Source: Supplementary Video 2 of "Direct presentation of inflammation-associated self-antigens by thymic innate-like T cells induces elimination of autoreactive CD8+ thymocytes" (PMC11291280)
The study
The authors ask how developing mouse CD8 T cells that recognise the body's own inflammation-related molecules are dealt with in the thymus. GFP serves as a model self-antigen. Jedi thymocytes carry a T cell receptor specific for a GFP peptide.

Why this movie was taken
It is the no-antigen condition, with iNKT cells (innate-like T cells) from wild-type mice, which make no GFP; other movies use iNKT cells from IL-4-GFP mice. Sorted cells were mixed with fetal thymus cells into a reaggregate thymus organ culture, left to assemble overnight and imaged live by confocal microscopy, 1 frame per min. Jedi CD4+CD8+ (DP) thymocytes carry CellTrace Violet (cyan here; the caption says green) and the calcium dye Cal-520, brighter when calcium rises (yellow in the companion captions). iNKT cells carry CellTrace Yellow (magenta). Unlabelled fetal cells are not visible. A title card comes first; single panel; clock hh:mm:ss at bottom right; no scale bar stated.

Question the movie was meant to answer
How do the two cell types move and interact, and what does the thymocyte's calcium signal do around an encounter?

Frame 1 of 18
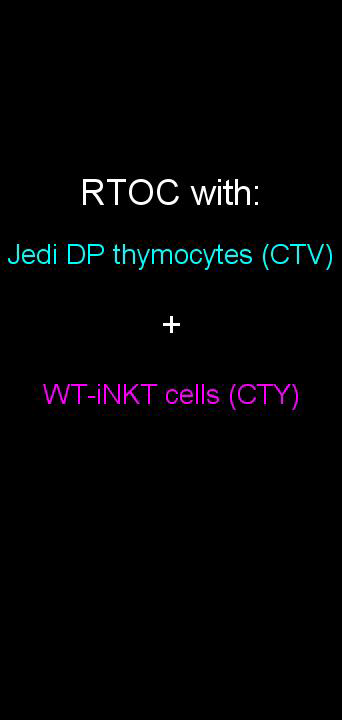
The system is a rebuilt piece of thymus, in which Jedi DP thymocytes are being tested by whatever their neighbours present. Each thymocyte carries a T cell receptor that recognises a GFP peptide on MHC class I. In the thymus generally, DP cells crawl through the stroma sampling such complexes. Receptor engagement opens a PLCγ–IP3 pathway that empties calcium stores and then draws calcium in across the plasma membrane, and strong signals typically slow or arrest the cell and can lead to its deletion. Cal-520 reports that calcium rise within seconds, while CellTrace Violet marks the thymocyte regardless of signalling.

The iNKT cells, marked by CellTrace Yellow, are themselves selected on CD1d, and some make IL-4 at steady state. They could plausibly display their own products on MHC class I to passing thymocytes. Here they are wild type and make no GFP, so the two cells can meet without the Jedi receptor's cognate peptide. Contact alone would then be expected to cause little sustained calcium, though brief flickers from weak self-ligands or chemokines remain possible.

This frame only names the pairing, Jedi DP thymocytes with WT iNKT cells; no cell is visible yet, so motility, contact and resting calcium are still unknown.

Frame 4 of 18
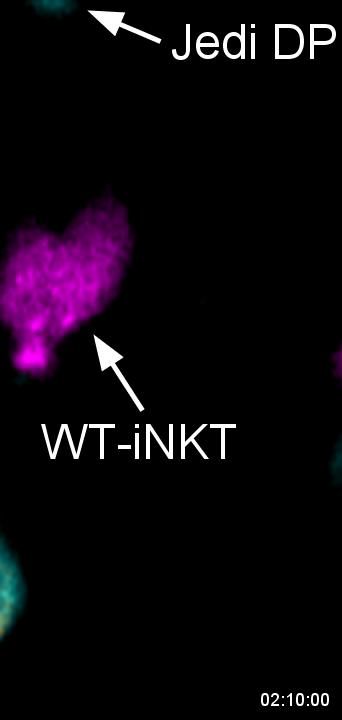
The labelled Jedi thymocyte and the WT iNKT cell have not met yet, so this is the baseline before contact. Only an edge of the thymocyte has entered the field, showing CellTrace Violet with no obvious Cal-520, which fits resting calcium, though too little of the cell is visible to be sure. Between the two cells lies tissue that looks empty but is probably packed with unlabelled fetal stroma and thymocytes, through which either cell would have to squeeze.

The iNKT cell is irregular, with two broad lobes and a narrow knob at the opposite end where CellTrace Yellow is concentrated. In crawling T cells, actin pushes out the front while myosin contracts a rear uropod, so the lobes are probably competing protrusions and the knob a uropod. Two overlapping cells could look similar, and one still cannot give direction.

A second thymocyte, cut off by the field edge, has a faint Cal-520 tint with no iNKT cell visibly touching it, so some calcium signal may exist without this contact.

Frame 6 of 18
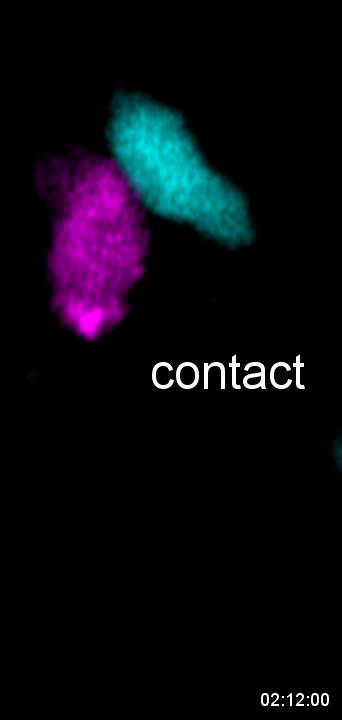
The Jedi thymocyte has now run into the WT iNKT cell, and its receptor appears not to have triggered: CellTrace Violet fills the cell with no visible Cal-520 before or at contact. That fits an iNKT cell with no GFP peptide to show, but the contact is under a minute old, so a delayed rise remains possible.

The thymocyte crawled in tapered tip first, covering much of a body length in the last minute. It now lies flank to flank with the iNKT cell, its narrower end reaching past. It has therefore not rounded up against its partner as strongly triggered T cells often do, and is probably sliding by, although one contact frame cannot prove that.

The iNKT cell advanced toward the thymocyte with its bright knob trailing, which supports the uropod reading and makes two overlapping cells less likely. One lobe came to dominate its front, and its advance slowed by contact, perhaps through crowding.

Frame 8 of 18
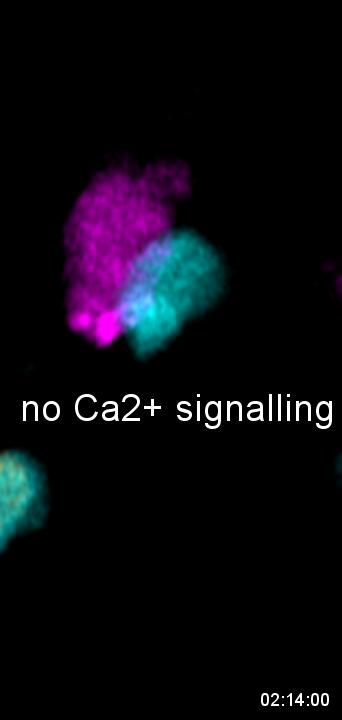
The Jedi thymocyte is now pressed against the WT iNKT cell but still shows no visible Cal-520, two minutes after first touch. Cognate peptide usually raises calcium within seconds to a minute or so, so this silence makes a delayed response less likely and fits a receptor that finds no GFP peptide. Another thymocyte, entering with some Cal-520 signal and no visible iNKT partner, shows the dye can report here, though not that this cell is equally loaded.

My "sliding by" reading was incomplete: the thymocyte travelled down the iNKT flank, then turned inward, shortened and widened its contact near the uropod. Adhesion, perhaps LFA-1 binding ICAM-1, or crowding could hold it there without antigen. Some of the overlap may be one cell lying above the other.

The iNKT cell shifted only slightly, losing one front lobe and extending another on the opposite side, so it is still probing rather than arrested in shape.

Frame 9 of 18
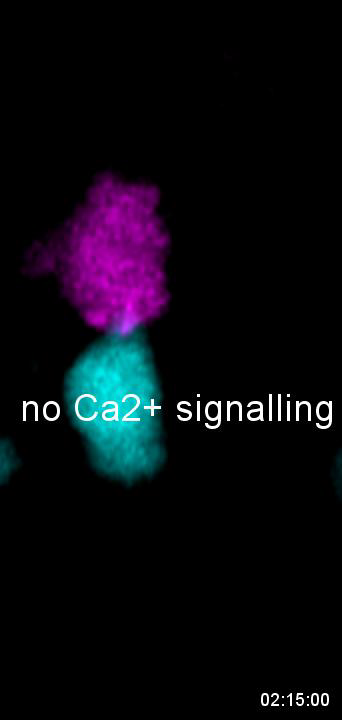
The Jedi thymocyte is disengaging from the WT iNKT cell without having visibly signalled. About three minutes after first touch it shows CellTrace Violet but still no visible Cal-520. In the last minute its body moved most of a cell length past the iNKT rear, and the broad contact shrank to a narrow bridge between the thymocyte's tapered end and the iNKT cell. That end is probably now its trailing edge, the last adhesion to be released as the cell crawls on. The inward turn I read as possible holding was therefore brief. In thymic slices, cognate peptide makes calcium rise and crawling stop together within about half a minute (PMC3660248), so the quick departure and the silent calcium support each other.

The iNKT cell has withdrawn its earlier front lobe and extended a thin protrusion from the opposite flank, so it keeps probing. Its CellTrace Yellow-rich knob is dimmer and broken up, but the most concentrated label still lies at the same pole, now beside the thymocyte's last attachment. That pole has therefore kept its identity while protrusions come and go elsewhere, as a uropod would.

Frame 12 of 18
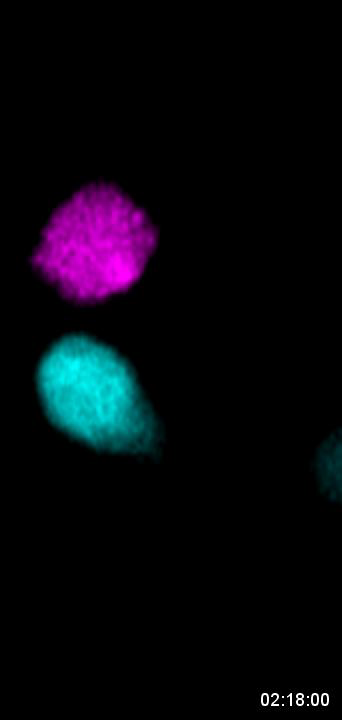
The Jedi thymocyte has let go of the WT iNKT cell without a visible calcium rise. At 02:16 its tapered end still reached, or almost reached, the iNKT cell; it then drew back, leaving a clear gap by 02:17. With one frame a minute, contact lasted at least three minutes and less than six. Cal-520 stays undetectable afterwards, which makes a delayed response to this encounter less likely.

The thymocyte did not crawl straight off as I suggested: it stayed close by, rounded up, then extended a thin, tapered process away from its former partner. Losing adhesion probably let cortical tension round it before it repolarised; rounding without calcium need not mean receptor-driven arrest. CellTrace Violet brightened through the release and the rounding. Stacking the dye in a thicker cell explains part of this, but the cell's total signal also rose, so more of it had probably come into the focal plane. The process could be a new front or a trailing uropod.

The iNKT cell also rounded, withdrawing its flank protrusion. Its CellTrace Yellow-rich patch persists near the former contact, broader than the earlier knob, so the clustered material outlasts the polarised shape, at least for a minute or two.

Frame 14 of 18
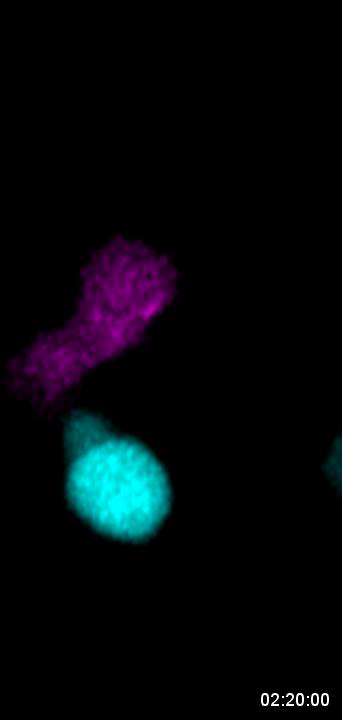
The Jedi thymocyte has resumed crawling away from the WT iNKT cell, with Cal-520 still undetectable three minutes after the gap opened. This favours the tapered process being a new front. It lengthened away from the iNKT cell while the body stayed nearly in place, then within the next minute the body surged forward into it by rather more than half a cell length. A fainter, blunt extension now trails back toward the iNKT cell, probably a uropod pulled in by myosin contraction. The pause therefore looks like repolarisation rather than receptor-driven arrest.

The iNKT cell stayed rounded for another minute, then sent a broad arm toward the space the thymocyte had just left. Its tip nearly meets the thymocyte's rear, so a brief second touch is possible. It may be following the departing cell or simply entering freed space. Its total CellTrace Yellow signal has roughly halved in two minutes, which thinning alone would not do, so part of the cell has probably left the focal plane. The loss of the distinct bright patch therefore says little about whether a uropod is present.

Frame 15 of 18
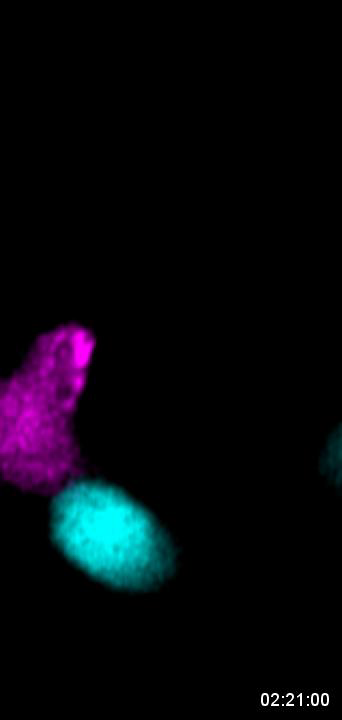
The WT iNKT cell has caught up with the Jedi thymocyte and touches it again, and the thymocyte still shows no visible Cal-520. This time the iNKT cell closed the gap: its body flowed into the broad arm by about half its stretched length within the minute, while the thymocyte advanced only about a third of its own. The new contact is narrow, one corner of the iNKT front against the thymocyte's rear, and too recent to rule out a later rise. Pursuit or a shared path through the stroma could both explain it.

The thymocyte has drawn in its blunt rear extension, as expected of a retracting uropod, and become oval, with a thin, dimmer edge pointing away from its partner. It is probably still crawling forward rather than turning to engage.

CellTrace Yellow is again concentrated at the iNKT cell's trailing tip as the cell moves, which supports a uropod there.

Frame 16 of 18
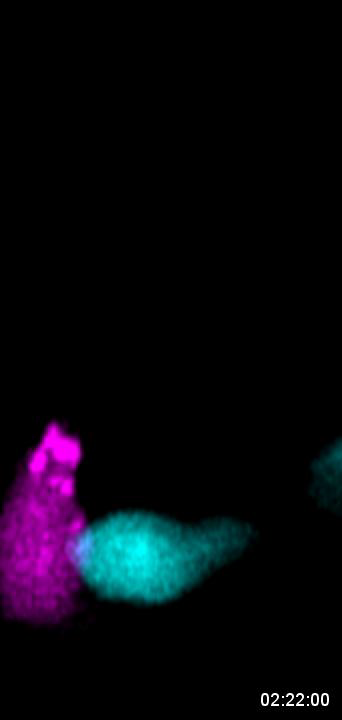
The WT iNKT cell is moving past the Jedi thymocyte instead of following it, and this second contact still raises no visible Cal-520 about a minute after it was first seen. The iNKT cell advanced by a further half or more of its stretched length, so its flank now lies against the thymocyte's rounded rear. That weakens my pursuit reading and favours a chance meeting in shared space. The two labels overlap in a small patch at the contact, from closely pressed membranes or one cell lying partly over the other.

The thymocyte swung its long axis and sent a tapered process directly away from its partner, while its body shifted only a little. It extended a similar process before its earlier surge, so this is probably a new actin-driven front, and the cell is not turning to engage.

CellTrace Yellow now sits in bright clumps at the iNKT cell's trailing tip, strengthening the uropod reading. The clumps are probably dye-rich organelles; in other migrating leukocytes lysosomes gather in the uropod and boost myosin contraction there (PMC8184920), but nothing here identifies them.

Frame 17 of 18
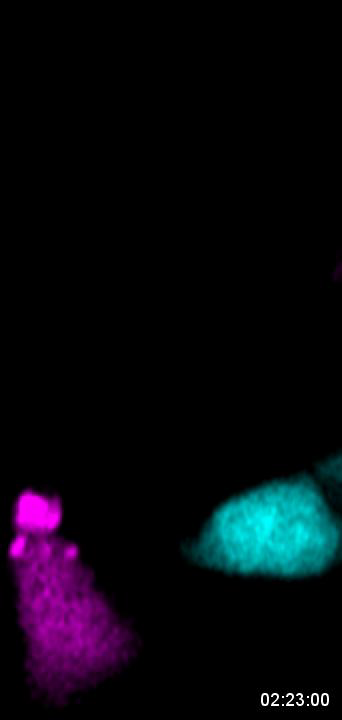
The Jedi thymocyte has broken its second contact with the WT iNKT cell, again without visible Cal-520. The touch lasted roughly one to three minutes. This repeats the first outcome: the receptor probably finds no GFP peptide, so no stop signal holds the cell, although a single pair cannot establish the rule.

The tapered process was indeed the new front. In one minute the body surged about a body length in its direction, matching the earlier extend-then-surge step. A thin, dim tip still points back toward the iNKT cell, probably the retracting rear. The thymocyte's front now lies against or very near another dimly labelled thymocyte at the field edge, also without obvious Cal-520.

The iNKT cell advanced less, spreading a broad front while its CellTrace Yellow-rich clumps gathered into a knob behind a narrowed neck. That fits actin-driven spreading ahead of a myosin-constricted uropod. The cells' diverging paths further weaken the pursuit idea.

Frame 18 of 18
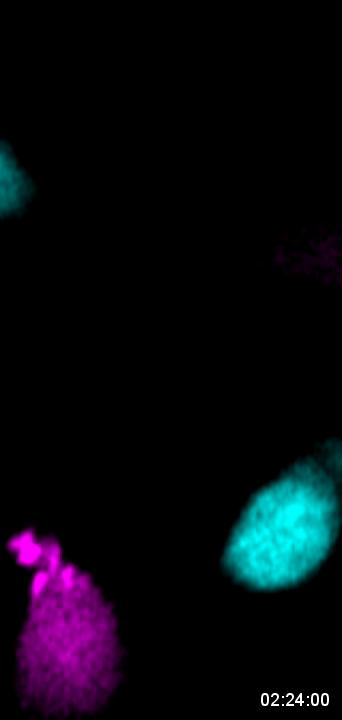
The Jedi thymocyte stays free of the WT iNKT cell and its Cal-520 remains undetectable, so neither encounter produced a visible calcium rise during contact or in the minutes sampled afterwards. This is what a receptor finding no GFP peptide should do, but it rests on one pair, and this cell's dye loading was never shown directly.

After its surge the thymocyte has paused, drawing in its thin rear tip and becoming a compact oval. Its far end carries a short, dim extension, probably a new front, which meets the dimly labelled thymocyte at the field edge. The two are separate cells: a dim gap still divides them in part, and that neighbour had been sitting there since before the first iNKT contact. It, too, shows no Cal-520, so meeting another thymocyte is also silent so far. Another extend-then-surge step may be starting.

The iNKT cell mostly pulled up its rear: the CellTrace Yellow-rich knob moved toward the body and broke into irregular clumps, while the front advanced little and lost its side spread. Myosin contraction probably drives this, with protrusion and retraction alternating.

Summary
In this reaggregated thymus, Jedi DP thymocytes crawl among other cells while their receptors sample peptide–MHC class I. Cognate GFP peptide should raise calcium and slow the cell, but these WT iNKT cells make no GFP. The followed thymocyte met one iNKT cell by 02:12, slid along its flank, pressed against it at 02:14 and was leaving by 02:15. A tapered end reached, or almost reached, the iNKT cell until 02:16, and a gap was clear by 02:17. The thymocyte rounded, extended a process away from its partner by 02:18, and surged into it by 02:20. The iNKT cell then repolarised and touched the thymocyte's rear at 02:21–02:22. The thymocyte extended a second process and surged free by 02:23. At 02:24 it was compact, still separate from the iNKT cell and touching a neighbouring thymocyte. Cal-520 stayed undetectable in this cell throughout. Actin-driven protrusion followed by myosin-driven rear retraction probably powers both cells' steps.

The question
This movie answers the question partly. Without GFP, the two cells meet by crawling, stay together for three to six minutes and then one to three, and separate, and the thymocyte shows no visible Cal-520 before, during or after. Frames 6–9 show the first contact, frames 11–12 the silent release, frames 15–16 the second contact, and frames 17–18 the second release. The on-screen "no Ca2+ signalling" in frames 8–9 is the authors' reading, which the image supports. In the companion IL-4-GFP movie (Video 1), a thymocyte as dark as this one lit up between 00:43, when contact is labelled, and 00:44, and dimmed again over the next two to three minutes. Dark cells can therefore respond, and one frame a minute can catch the rise. The contrast has limits. In that movie calcium also faded by 00:37 while the cells still touched, so quiet minutes occur with antigen too; in Videos 3 and 4 the thymocyte was already bright when first shown apart from its labelled partner. The resting dye level is not visible here, so small rises or brief flickers could be missed, and this cell's dye loading is unproven. One pair cannot show that missing antigen is the reason.

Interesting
Thymocyte signal at one field edge shows Cal-520 without a visible iNKT partner (frames 4, 7 and 8), in the cell body but not its thin border. When only a thin border is in the field (frames 5 and 9) none is seen, so calcium was not necessarily flickering. Self-ligands on unlabelled stroma, a partner outside the field, chemokines or uneven dye loading could explain it. The signal is clear, its cause unknown. A ratiometric calcium reporter, MHC class I-deficient stroma and ionomycin at the end would separate these.

After the first release, and during the second contact, the thymocyte sent a process away from the iNKT cell and then surged (frames 12–14, 16–17). The first process appeared only after the gap had opened, so it did not cause that separation. This could be contact-induced repolarisation or ordinary stepwise crawling. I am confident of the sequence but not of a repulsive cue. Tracking many contacts against cell-free turns, with Rac or myosin inhibition, would test it.

The iNKT cell's CellTrace Yellow-rich clumps form their sharpest cluster at the rear when it is elongated (frames 4–8, 15–18). They persist as a broader patch when it first rounds (frames 11–12) and are lost from view at 02:19–02:20, when part of the cell probably left focus. They may be organelles packed into a transient uropod; lysosomes do gather there in other leukocytes (PMC8184920), but this is unproven here. Lysosome or Golgi dyes with a uropod marker such as ezrin would identify them.

